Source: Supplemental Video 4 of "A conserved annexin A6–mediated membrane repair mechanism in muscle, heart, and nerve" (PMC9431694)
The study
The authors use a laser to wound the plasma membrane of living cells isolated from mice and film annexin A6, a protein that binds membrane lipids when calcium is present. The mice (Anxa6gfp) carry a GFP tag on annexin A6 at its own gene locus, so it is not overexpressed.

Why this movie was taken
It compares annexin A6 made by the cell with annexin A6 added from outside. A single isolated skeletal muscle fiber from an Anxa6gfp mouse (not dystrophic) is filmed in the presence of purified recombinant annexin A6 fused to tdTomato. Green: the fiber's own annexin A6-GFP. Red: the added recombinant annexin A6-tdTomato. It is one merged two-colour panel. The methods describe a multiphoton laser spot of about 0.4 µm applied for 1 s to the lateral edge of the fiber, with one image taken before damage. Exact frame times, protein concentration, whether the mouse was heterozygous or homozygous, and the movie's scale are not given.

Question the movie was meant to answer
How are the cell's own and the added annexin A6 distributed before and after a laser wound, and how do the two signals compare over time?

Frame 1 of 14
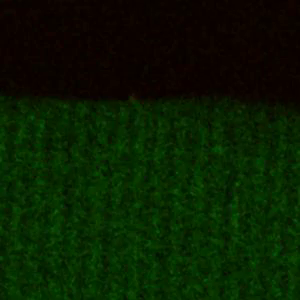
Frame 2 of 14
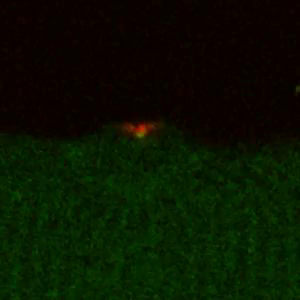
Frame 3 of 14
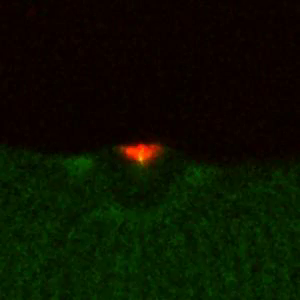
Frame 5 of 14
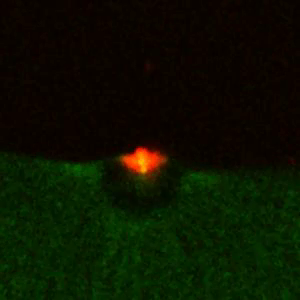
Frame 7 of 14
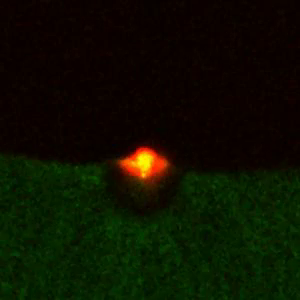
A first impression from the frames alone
Transient annexin A6-GFP depots flank the wound and fade as the GFP bulb swells. Seen: paired GFP clusters appear by frame 3. The one on the fainter-rim-free left flank is brightest around frame 4. Both flatten against the sarcolemma and have largely faded by frame 7, the step in which the GFP core becomes a bulb. No matching tdTomato is visible in them. Established: annexin A6 binds acidic lipid when calcium is high, and travels along the sarcolemma to wounds in injured myotubes. Inference: the clusters may be a staging pool bound at the edge of the calcium domain and later passed to the cap. Release as calcium falls, or sarcoplasm heaped up by contraction, would also fit. The left-right asymmetry suggests local membrane structure, such as a nucleus or triads, helps set where the depot forms.

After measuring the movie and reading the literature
Brief annexin patches form beside a muscle wound
In one laser-wounded mouse muscle fibre, the cell's own annexin A6 briefly gathers under the membrane on both sides of the wound and then fades, much as described before in cultured human muscle cells; the movie does not show that this material feeds the repair cap.

This rests on 1 fibre, and the tests that would settle cause (a calcium dye, an inert cytosolic marker, photoconversion of a patch) cannot be run on the movie. 

Seen. When a muscle fibre is wounded, annexin A6 builds a cap over the hole. Here the fibre's own annexin A6 also gathers, briefly, under the membrane on both sides of the wound. Straightening each frame along the fibre edge, the left patch rises from 1.4 times deep cytoplasm before wounding to 2.7 times at frame 4, and the right from 1.1 to 1.8; areas far from the wound never exceed 1.28. Total excess is highest at frame 5, because the patches spread along the membrane as they dim; half or more is gone by frame 7 and most by frame 9. The added red annexin shows no matching patch, although point values are slightly above far levels in places. The patches are not clipped and no bright pool precedes the wound.

Not shown: that the patches are a staging pool for the cap. They do not move steadily inward, and a dark zone separates them from the cap. Cap and patches grow together in frames 3 to 5, and the cap keeps growing after the patches have gone. In favour, flank loss and cap gain coincide at frames 6 to 7, but red from outside the cell speeds up at the same step (10.6k to 47k per frame), as a longer gap between frames would produce; the Methods describe such a change, though this movie's interval is unknown.

Inferred. The simplest account is reversible, calcium-driven binding to membrane around the wound, with release as calcium falls. That sequence was described for annexin A6-GFP in human myotubes: a rise along the membrane over a large area, release from about 20 s, then a tight cap (PMC7409186). Heaping of sarcoplasm remains a serious rival: the edge moved about 50 pixels early, striations weakened, and there is excess below the depleted zone too. But the edge was nearly still while the patches peaked and faded, and 2.7-fold is large for crowding.

The source paper reports the cap and clearance zone but, in the text and figures I opened, not the patches. Its Figure 2F fibre shows none at 10, 64 or 350 s, which counts against generality. No other movie covers a skeletal fibre just after wounding (0 of 5); the late z-stack shows none. Supplemental figure images were not opened. What is left as new is narrow: two discrete, unequal patches in one adult fibre at native expression, without visible added annexin.

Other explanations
1. Sarcoplasm heaped by contraction or displaced from the dome, about 25% as main cause. For: the edge moves about 50 px between frames 1 and 3, striations weaken sharply and there is excess beneath the dome. Against: the edge is nearly still from frame 4 while the flanks peak and vanish; the GFP-poor zone deepens as the flanks fade; 2.7-fold is large. The deciding test (inert cytosolic marker) cannot be run here.
2. Pre-existing structures (nucleus, triads) brought into focus, about 10%. For: the left edge is sharper in frames 4-6, although a bright submembrane patch gives that too. Against: two-sided centring on the wound. The left-right asymmetry is seen; its cause is untested.
3. Noise, bleed-through or clipping, below 3%: null windows, absence of a matching red shape and unsaturated flanks argue against. Remaining few percent: other causes.
Separate question, whether the patches feed the cap (the first reader's staging pool): about 15-20% as an appreciable contribution. For: flank excess falls 13.9k from frame 6 to 7 while green above threshold in the cap gains 20.3k. Against: left centroid stays at x 73-80 and the right at 197-209 in frames 2-8, with no progressive inward movement; a dark gap stays between flank and cap; cap and flanks grow together in frames 3-5; the cap gains about 54k more in frames 7-14 while the flanks lose only about 10k. The frame 6-7 jump is not specific: red from outside rises from 10.6k to 47k per frame at the same step, as a longer frame interval would give (Methods: 8 s then 30 s). Photoconversion is the missing test. A path outside the imaged plane is not excluded.

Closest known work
Nearest: PMC7409186 (opened): human myotubes with AnxA6-GFP wounded at the edge; signal rises at the plasma membrane over a large area around the rupture by 13 s, is released from about 20 s back to the cytoplasm, and a cap forms by 26 s; the authors infer falling calcium. Same: protein, perilesional rise, release as the cap concentrates. Left as new: adult mouse fibre, native locus, two discrete unequal patches rather than a broad membrane signal, no visible enrichment of the added red annexin; all from 1 fibre. PMC8877144 (opened): ANXA6 and ANXA4 reach the wound in a wave-like motion along the sarcolemma; no inward movement was measured here. PMC5031802 (opened): dysferlin and PS recruited from adjacent sarcolemma in zebrafish, a precedent for lateral supply but not of annexin A6. The mouse 'shoulder' domain, as cited in PMC7409186, holds dysferlin, MG53, BIN1, EHD2, PS and PIP2 next to the cap; the original paper was not opened.

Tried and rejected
Progressive inward movement of the clusters: not found (kymograph and centroids). Mass balance of flank loss against cap gain: does not close beyond frame 7, and is only rough, from a single optical plane and a display clipped in the cap. Frame 6-7 coincidence as evidence of transfer: rejected, because red accelerates at the same step. Pre-existing pool in frame 1: none. Persistence in the late z-stack, video 1: flank maximum 1.03-1.38 of base, mostly within its far maximum 1.27-1.59; the same kind of measure finds the clusters in the main movie. Not run: measurement of the cardiomyocyte and neuron movies.

